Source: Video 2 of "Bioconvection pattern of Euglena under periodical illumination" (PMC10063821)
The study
The authors put swimming Euglena gracilis in a shallow closed chamber, light it evenly from below, switch the light on and off at periods from 8 to 200 s, and film how the cells distribute themselves.

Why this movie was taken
It follows one culture under the 20 s period (15 s at 3000 lx, 5 s dark). The culture (1.0 × 10^6 cells/mL, kept in the dark for 1 h beforehand) fills a circular hole, 40 mm wide and 3 mm deep, between two glass plates at about 24°C. Single panel, camera view of the whole chamber, no stain: green is the cells themselves, deeper green where they are denser. The printed clock, apparently h:min:s, runs from 00:00:00 to 04:50:40, about 40 s per distinct frame. Scale bar 5 mm.

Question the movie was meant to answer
How does the distribution of cells across the chamber change over time under periodically switched light?

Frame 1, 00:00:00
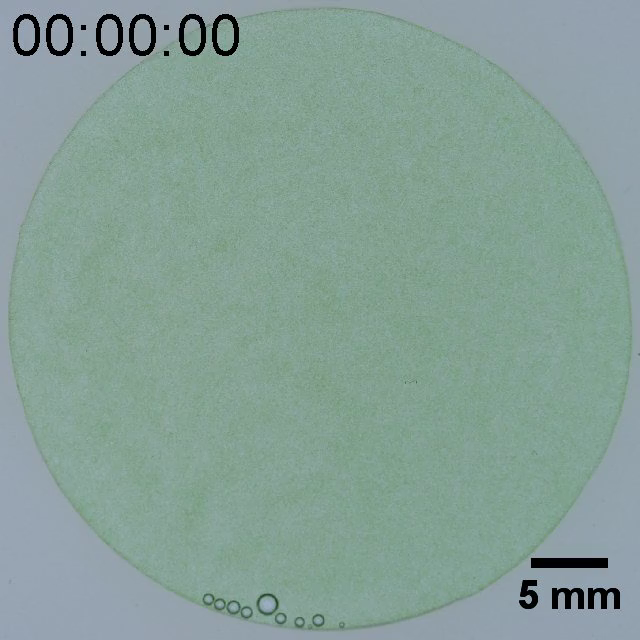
Each Euglena gracilis cell is a single swimmer roughly 50 µm long, pulled along by one emergent flagellum and coloured by its chloroplasts, so absorption by chlorophyll lets depth of colour report how many cells lie in the light path. In other work, light is sensed at the flagellar base, where photoactivated adenylyl cyclase makes cAMP that alters flagellar beating and steers the cell; the eyespot probably helps by shading this sensor as the cell rotates. Euglena swims toward weak light and away from strong light (PMC11588070). In darkness gravity guides it: older cultures swim upward, but young ones swim downward (PMC10967724), and this culture's age is not given. Strong light from below should therefore drive cells to the top of the chamber. Because they are denser than water, a crowded upper layer becomes unstable and sinks in plumes, and the return flow carries cells along: bioconvection. Switching the light every few seconds interrupts this drive, testing whether the pattern persists, shifts or reorganises.

At time zero the population is still nearly evenly dispersed. Colour is almost uniform from wall to wall, with only faint mottling and no distinct clusters or cell-free zones, as expected if dark-kept, mixed cells have not yet organised. This top view sums cells through the 3 mm depth, so vertical layering could already exist unseen.

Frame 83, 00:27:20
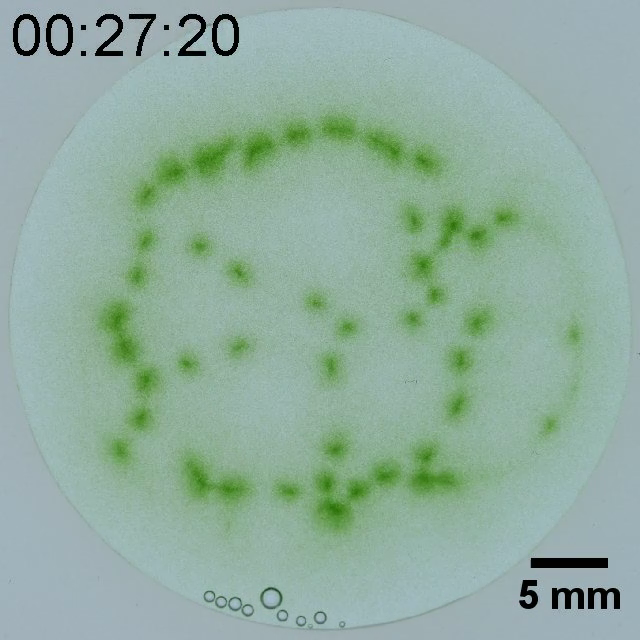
The Euglena have organised themselves into bioconvection, and that pattern has then coarsened. Within five minutes the even suspension broke into well over a hundred small clusters about 2 mm apart, each probably a sinking plume fed by cells gathering near the top, with a further band of cells along the wall. Over the next 20 minutes the clusters became fewer and larger, to roughly 45. Neighbouring plumes probably draw cells from the same fluid and merge or outcompete each other, though some clusters may simply disperse.

The cells also left the wall. The rim band broke up, then faded or shifted inward, leaving a faint arc on one side, while clusters lined up in chains around a sparser interior. In other work, Euglena also respond to lateral light differences, so cells may swim toward the shade of dense clusters. Repeated 5 s dark phases evidently do not prevent clustering: at roughly 0.1 mm/s, cells would swim only about 0.5 mm in that time.

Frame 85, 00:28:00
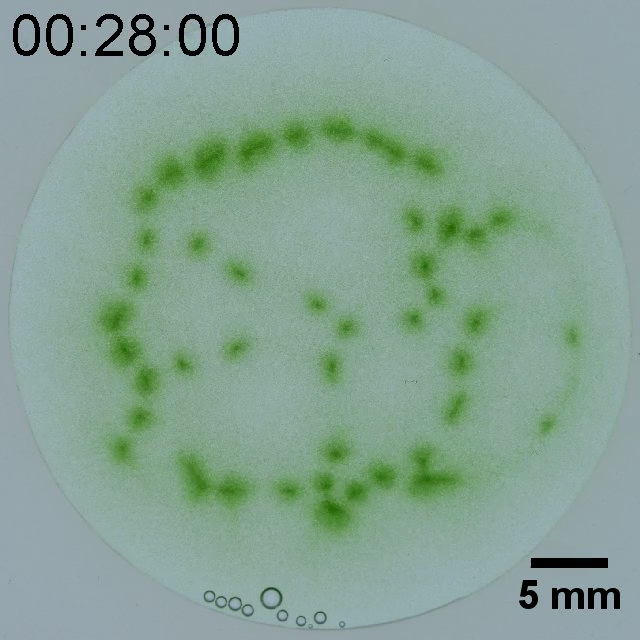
The bioconvection pattern is now nearly steady, with only slow local rearrangement. At roughly 0.1 mm/s, a Euglena could swim about 4 mm in these 40 s, yet most clusters stay within about 0.3 mm of where they were. The clusters therefore do not wander at swimming speed. Probably individual cells keep circulating, sinking in the plume and swimming back up around it, while the plume holds its place, although single cells are not resolved here.

Coarsening continues on a small scale. In the branching chain, a two-lobed cluster has drawn together into one compact patch, as expected if neighbouring plumes share an inflow. Elsewhere clusters mainly change outline, and the faint arc of cells near the wall persists with its two small clusters.

If the period is 20 s, the frames are two full light cycles apart and fall at the same phase. The pattern thus survives repeated dark phases, but any pulsing within a cycle would go unseen.

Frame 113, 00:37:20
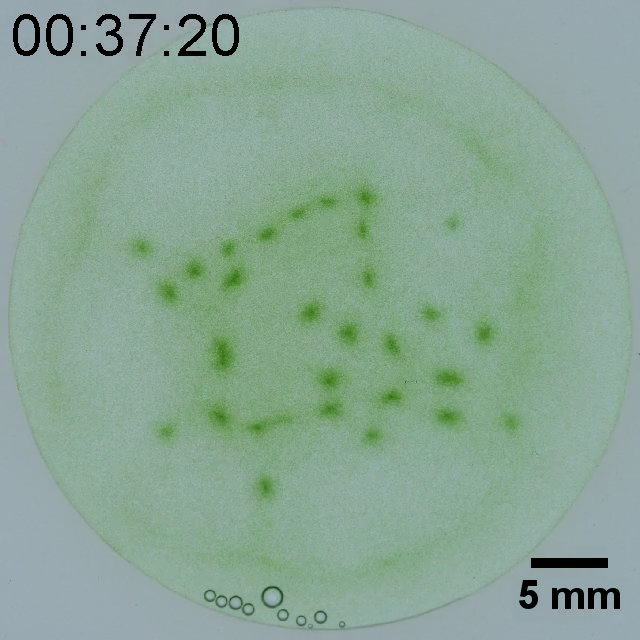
The Euglena have abandoned the near-steady pattern, showing it was only a plateau. For about two minutes the plumes held, then from roughly 30 minutes the peripheral chains divided, leaving two lines of smaller clusters that moved apart. The inner line drifted about 4 mm inward at roughly 0.01 mm/s, a tenth of swimming speed, suggesting that plumes relocate as cells enter on one side and leave on the other. The outer clusters moved toward the wall and faded into a diffuse band. The three central clusters barely moved.

About 29 smaller clusters remain, and the suspension between them is denser, so many cells have left plumes. Cell dispersal therefore accompanies this loss, unlike the earlier coarsening. Probably the cells' light response has shifted, through adaptation to repeated dark phases or weaker gathering near the top. The lit background shows no step near 30 minutes, so a brighter or dimmer lamp is an unlikely cause unless the camera compensated for it. A change in the unseen dark phases could still explain the sudden onset; if so, my earlier claim that clustering withstands dark phases would need caution.

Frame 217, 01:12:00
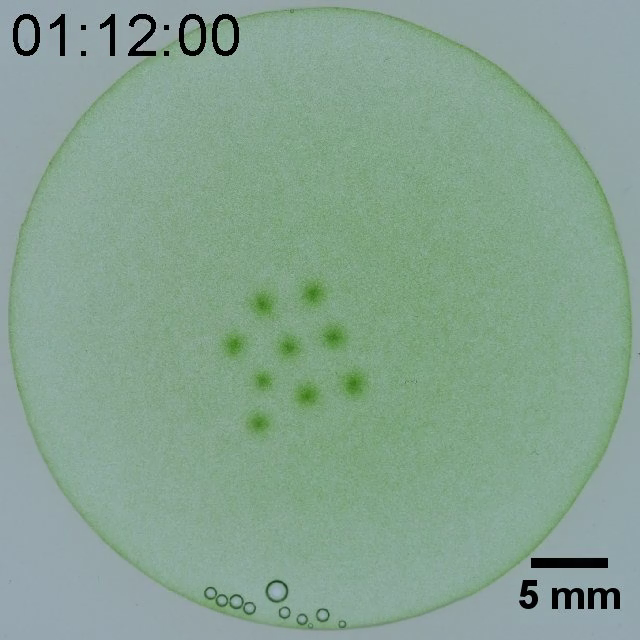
The Euglena have concentrated their plumes into one small colony, while the cells outside it form a graded haze, densest around the colony and palest just inside the wall. The collapse was fast: within about five minutes of the last note the scattered clusters drew inward and several merged, leaving about eleven, two of them large and dense, inside a hazy halo. By 46 minutes only nine remained. Outlying clusters had faded in place, and the large ones shrank without splitting, so they probably shed cells into the halo.

Those nine have since persisted. They sit roughly 3 mm apart, close to the chamber depth, as expected if each plume needs its own circulation cell: near enough to share inflow, too far apart to merge. Over 23 minutes the whole group shifted about 1 mm in one direction without spreading, so its plumes probably respond to something shared, such as slow flow or uneven cell supply.

The halo spread into a broad haze and a thin line of cells formed along the wall, supporting the earlier reading that cells are leaving plumes. Outside the colony, upward gathering is probably too weak to start new plumes, whereas existing plumes sustain themselves by recapturing cells, perhaps helped by their own shade.

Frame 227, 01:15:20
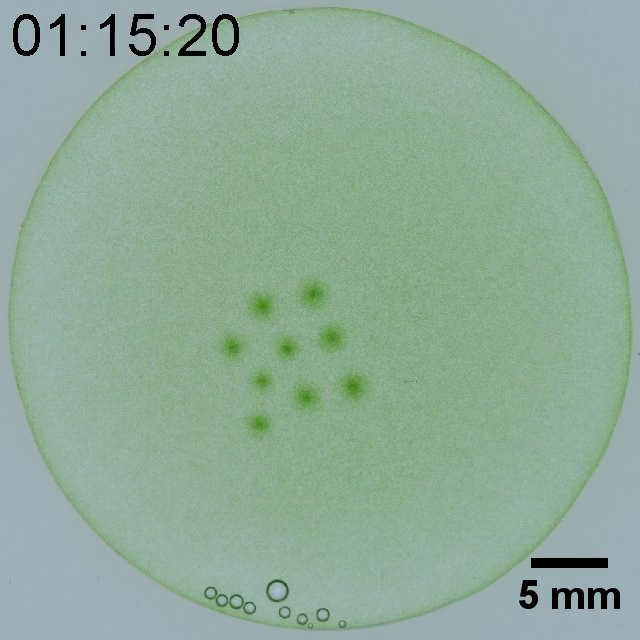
The Euglena are holding their nine-plume colony essentially unchanged, so this looks like a sustained state, not a stage of rapid collapse. Each cluster shifted by only about 0.2 mm or less over 200 s, roughly ten light cycles if the period is 20 s. At roughly 0.1 mm/s, a cell could swim out of a cluster 1 to 2 mm wide within tens of seconds, so free dispersal should have blurred the clusters. Their persistence fits continual recapture by the plume circulation, although cells that had stopped swimming and settled could also stay put, and single cells are not resolved.

Even the smallest cluster survives beside larger neighbours, so competition between plumes is now weak or balanced. No new clusters arise in the surrounding haze, and the thin line of cells along the wall remains, consistent with plumes that maintain themselves in a suspension too weakly gathered to start others.

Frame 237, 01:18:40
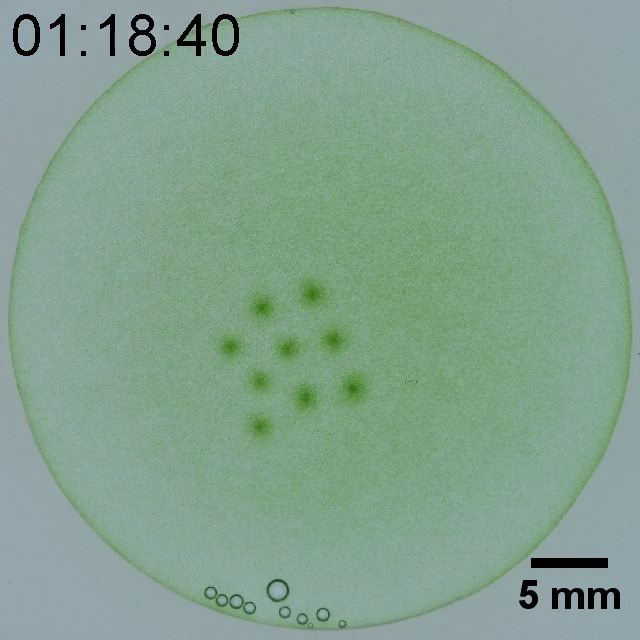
The Euglena keep their nine-plume colony through another 200 s, about ten light cycles if the period is 20 s, with no merging, splitting or new plumes. Clusters shift by only about 0.25 mm or less. A few at the edge move slightly outward, too little to show that the colony is spreading.

The smallest cluster keeps its share of cells: it stays about three quarters as dense as its neighbours and no broader, so it is not visibly losing cells faster than it recaptures them. Competition between plumes therefore still looks weak or balanced.

Between the plumes and the wall, dispersed cells seem to favour the central region, leaving a paler margin inside the thin wall line. Cells may be slowly drifting inward, yet this haze still starts no plumes. The overall darkening extends to the cell-free glass, so it does not report more cells.

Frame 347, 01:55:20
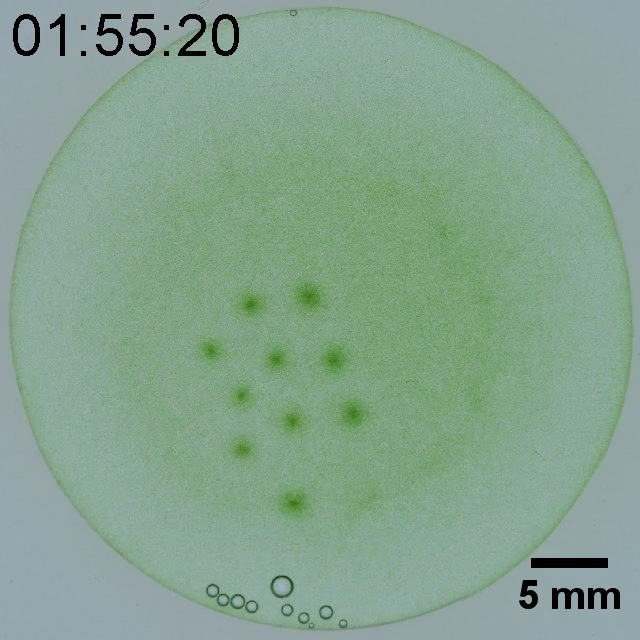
The Euglena outside the colony have started a new plume, so my claim that the surrounding haze was too weakly gathered to do so no longer holds. Between about 01:37 and 01:43, cells condensed roughly 5 mm from the nearest existing plume, and that tenth cluster has since persisted. No existing cluster split off to supply it. Dispersed cells had meanwhile gathered inward, leaving a paler margin near the wall. They now form a broken arc with faint condensations roughly 10 to 12 mm from the chamber centre, probably incipient plumes. Local crowding has probably crossed the threshold for sinking, perhaps aided by cells swimming toward shade.

The original nine plumes have spread, their neighbour spacing widening slowly from about 3.0 to 3.5 mm. This supports the outward drift I had dismissed. Each plume may be drawing in cells from the denser surrounding suspension and shifting toward that supply. Even the smallest survives, still compact and holding its share of cells.

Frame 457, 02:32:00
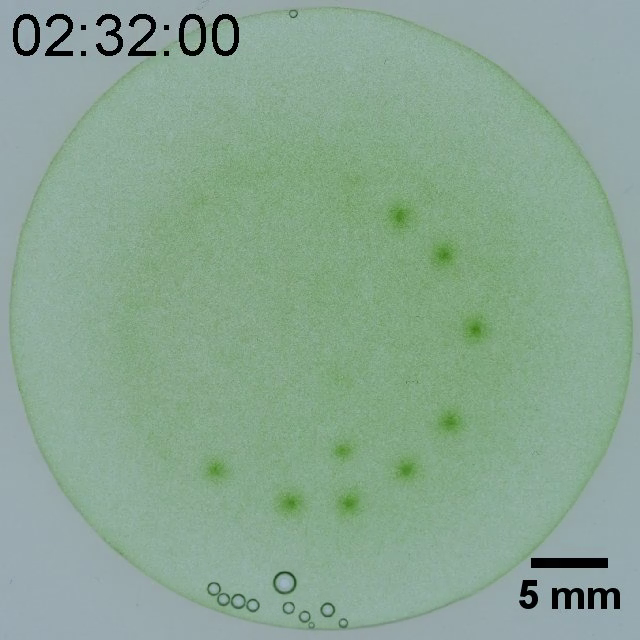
The Euglena have swapped the central colony for a chain of plumes on the surrounding arc, confirming that its condensations were incipient plumes. Six dense clusters appeared at or near those sites within about 20 minutes, three of them almost at once, without any visible split from the colony. The old plumes then shrank and faded one by one after drifting only about 1 mm or less, the loss sweeping across the colony from its far side toward the new chain. Of the original nine, one has drifted about 2 mm outward to extend the chain, one that moved about 2.5 mm toward the arc lingers inside it, and a third is a faint trace.

Recapture therefore sustains a plume only while cells keep arriving. Probably the arc plumes intercept cells that once replenished the colony, so old plumes leak faster than they refill, although a changing light response could also weaken them. Competition is not balanced as I suggested, and the smallest plume has now been lost. The fading also argues against the clusters being settled, immobile cells. Haze continues the arc around the chamber's other side, with a faint condensation beyond the chain's end, possibly the next plume.

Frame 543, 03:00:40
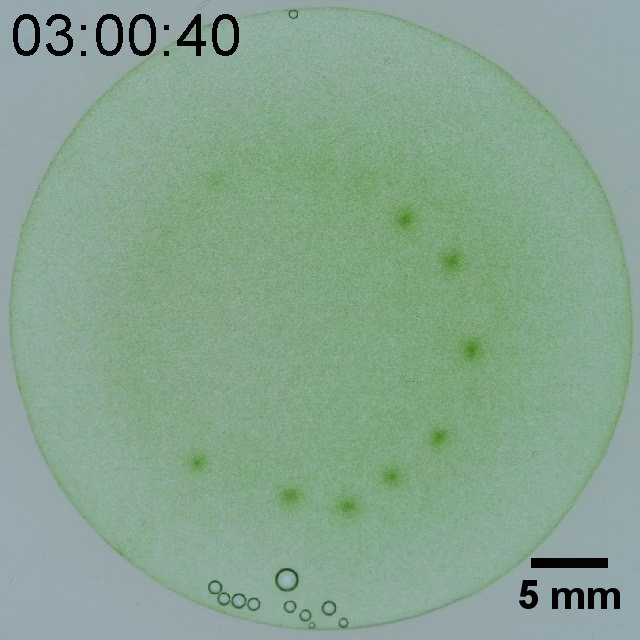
The Euglena have reduced their pattern to a single arc of eight plumes. The last inner plume shrank to a faint trace within about five minutes and was gone within about ten, with no visible merger into its neighbours. This is the expected fate if arc plumes intercept its incoming cells, and its speed suggests that recapture fails abruptly once a plume gets too small.

All eight arc plumes survive, keeping their distance from the chamber centre while several creep along the arc in the same rotational direction. The fastest move about 1.2 mm in 29 minutes, far below swimming speed, so plumes are again relocating gradually. Neighbours now lie about 3.4 to 6.4 mm apart, and some gaps widened while others narrowed, so simple mutual repulsion does not explain the drift; uneven cell supply or slow flow might.

The condensation I suggested as the next plume has stayed faint, as has another farther around the hazy arc, so cells there probably remain below the sinking threshold.

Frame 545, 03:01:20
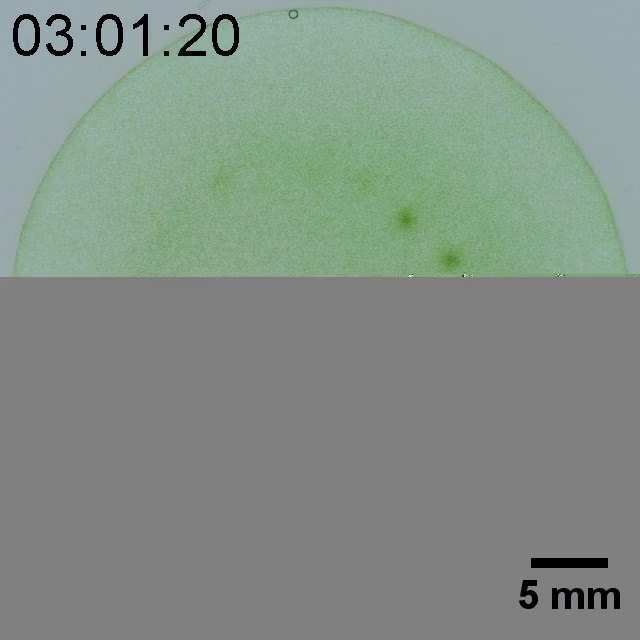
The Euglena visibly hold their pattern over these 40 s, about two light cycles if the period is 20 s, but only in the part of the chamber that can be judged. The rest of the image is missing through a recording or decoding fault, so the fate of the other six arc plumes is unknown and their absence here is not a loss of cells.

The two plumes at the visible end of the arc stay compact and within about 0.2 mm of their earlier places, although free cells could swim some 4 mm in that time. This fits continued recapture by the plume circulation. The two faint condensations farther around the hazy arc also persist. The more distant one looks slightly broader, but that is too small a change to show cells gathering toward a new plume, so these sites probably still lie below the sinking threshold.

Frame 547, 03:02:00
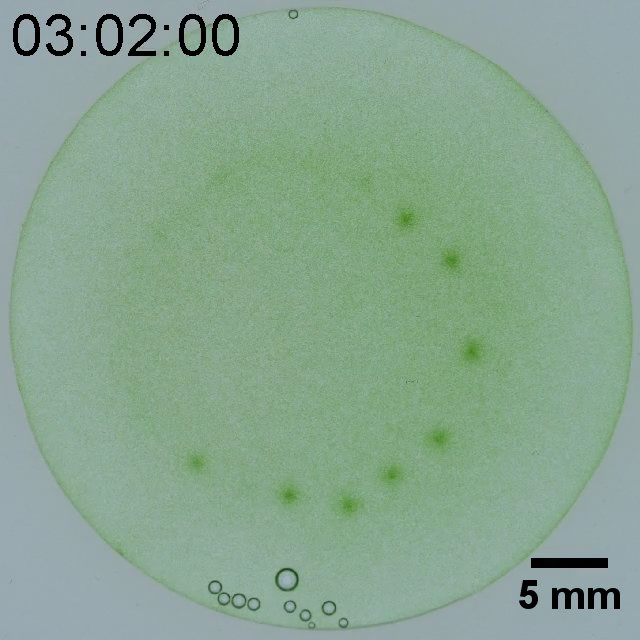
The Euglena did not visibly reorganise over these 40 s. With the whole chamber in view again, all eight arc plumes are still present, so the missing image hid no loss or merger. Neighbours remain about 3.4 to 6.4 mm apart, as they were before the fault, and the two plumes that can be compared directly moved by only about 0.1 mm. That fits each plume recapturing roughly as many cells as it leaks, across about four light cycles since the last complete view if the period is 20 s.

The faint condensations along the hazy arc are still there but no denser, and the more distant one is no longer distinctly broad, so the broadening I noted was probably frame-to-frame variation. Cells at these sites still seem too sparsely gathered to sink as a plume, leaving the arc of plumes open on that side.

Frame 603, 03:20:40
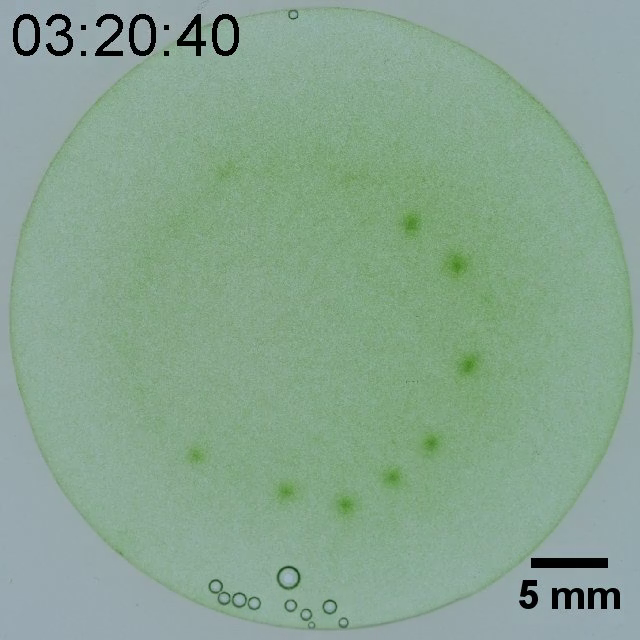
The Euglena keep all eight arc plumes while the whole chain creeps onward in the same rotational direction. The shift is steady and uneven: the plume in the middle of the chain's upper half moves about 1 mm in 19 minutes, roughly a hundredth of swimming speed, and the others about 0.2 to 0.6 mm. The plume at one end moves away from the hazy, plume-free part of the arc, although cells are available there. This weakens the idea that plumes simply drift toward richer supply and favours a slow chamber-scale flow, although unequal speeds mean the pattern does not rotate rigidly.

The fastest plume opens the gap behind it from about 6.1 to 6.6 mm and closes on those ahead without merging. A faint condensation appears in that widened gap, so cells may be gathering where neither plume captures them, but it is not yet a plume. On the hazy arc, the distant condensation stays weak and the nearer one has blurred into the haze.

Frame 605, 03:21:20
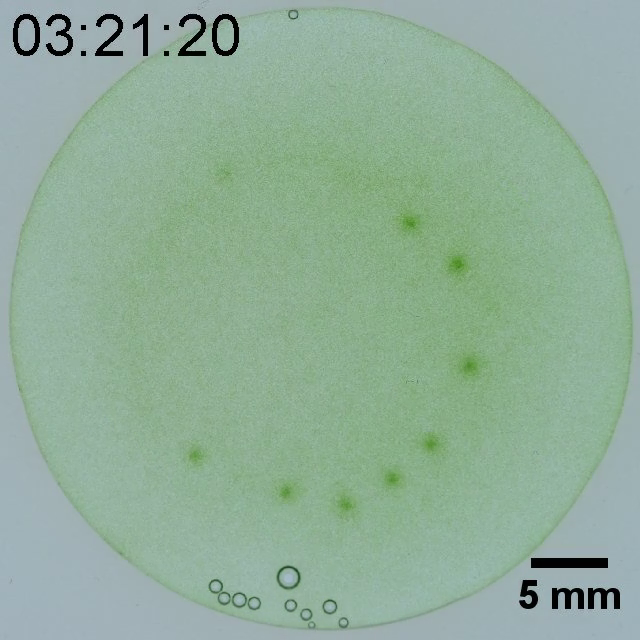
The Euglena did not visibly reorganise over these 40 s, about two light cycles if the period is 20 s. All eight arc plumes remain separate and within about 0.15 mm of their earlier places. The slow creep along the arc would move even the fastest plume only about 0.04 mm in this time, so these small shifts neither support nor weaken the idea of a chamber-scale flow. They more likely reflect cells redistributing within each plume: one next to the widened gap changes from slightly elongated to rounder without clearly gaining or losing cells.

The faint condensation in that gap is no denser and has no compact core, so cells there are not visibly building a plume, and it may be only a passing fluctuation. The distant condensation on the hazy arc also stays weak. Existing plumes probably still recapture about as many cells as they leak, while cells between them remain below the sinking threshold.

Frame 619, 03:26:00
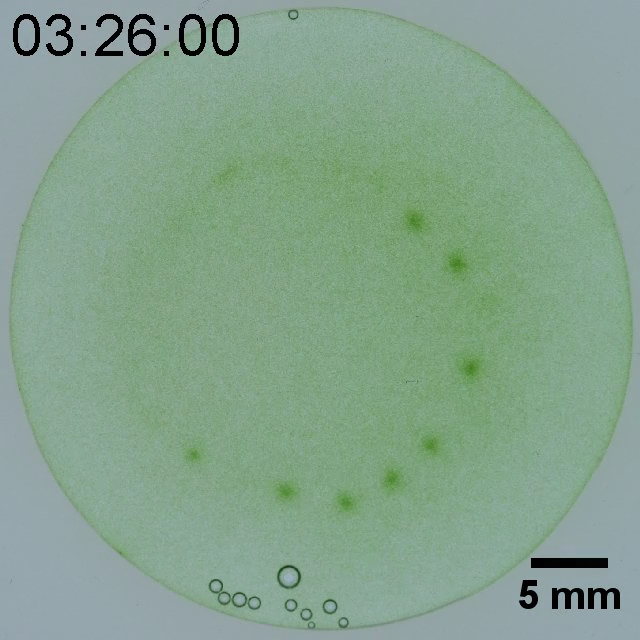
The Euglena keep all eight arc plumes through 280 s, about fourteen light cycles if the period is 20 s. Little creep is expected in so short a time: the fastest earlier mover advances only about 0.2 mm in its usual direction, and the others along the arc by about 0.1 mm or less, close to frame-to-frame variation. The plume at the end beside the hazy arc moves most, by about 0.2 to 0.3 mm, mainly away from the chamber centre and slightly along the arc toward its neighbour, so their distance narrows from about 4.0 to 3.8 mm. Flow around the arc alone would not carry it outward, so this plume probably also relocates individually as cells arrive unevenly around it. The two remain separate, so no merger has begun.

The widened gap opens slightly further, to about 6.7 mm, and its faint condensation persists without a compact core. That makes a passing fluctuation less likely, but cells there still form no plume. On the hazy arc, the distant condensation fluctuates between compact and smeared without steadily gaining cells, as expected if gathering there remains too weak to sustain sinking.

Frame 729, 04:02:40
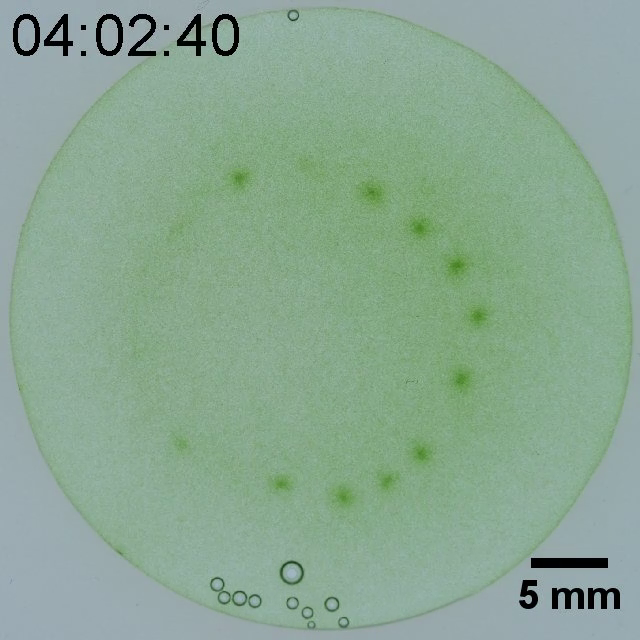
The Euglena have extended the arc with three new plumes, each growing at or near a faint condensation with no visible split from an older plume. The distant condensation on the hazy arc, weak for over half an hour, became compact within six minutes. A second plume thickened beside the chain's end between about 03:38 and 03:44, and the widened gap filled only after 03:56. I was wrong to see little prospect of growth at these sites: cells there were probably just below the sinking threshold, where slight extra gathering starts a self-reinforcing plume.

The plume at the opposite end meanwhile faded gradually to a pale patch, though its nearest neighbour is about 7 mm away. Close competition is therefore an unlikely cause; local cell supply has probably thinned. The other seven older plumes persist. Several plumes creep the same rotational way as before, by up to about 1 mm, so a slow shared flow remains possible alongside individual shifts.

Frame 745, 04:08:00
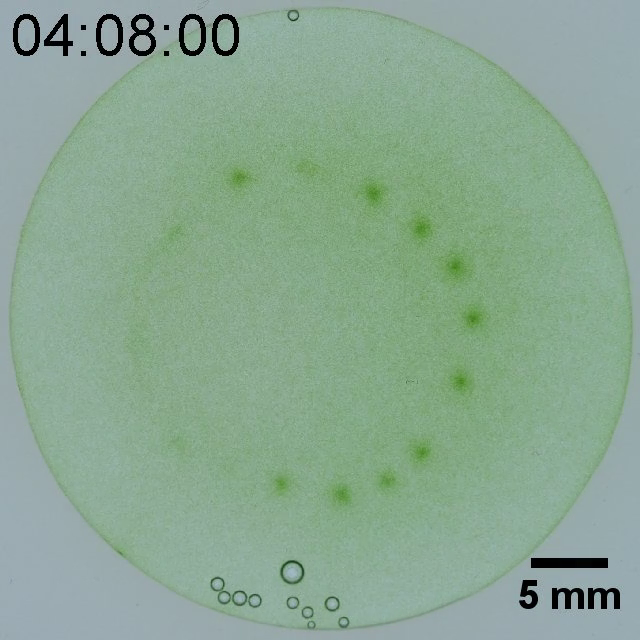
The Euglena keep all ten compact plumes, including the three new ones, while the fading plume at the far end loses its remaining cells. Over 320 s, about sixteen light cycles if the period is 20 s, its pale patch thins gradually to a bare trace and no cluster moves away from it. This fits recapture failing as local supply thins.

One plume midway along the chain shifts steadily by about 0.4 mm, inward and along the arc, while its neighbours move about 0.15 mm or less. A shared flow alone should carry them together, so this plume is more likely gaining cells unevenly around its edge.

In the wide gap between the two plumes at the chain's newest end, a faint condensation persists and looks slightly more gathered, and another weak one lies farther along the hazy arc. Neither has a dense core. Similar sites did become plumes before, so cells there may be near the sinking threshold, but growth is not yet established.

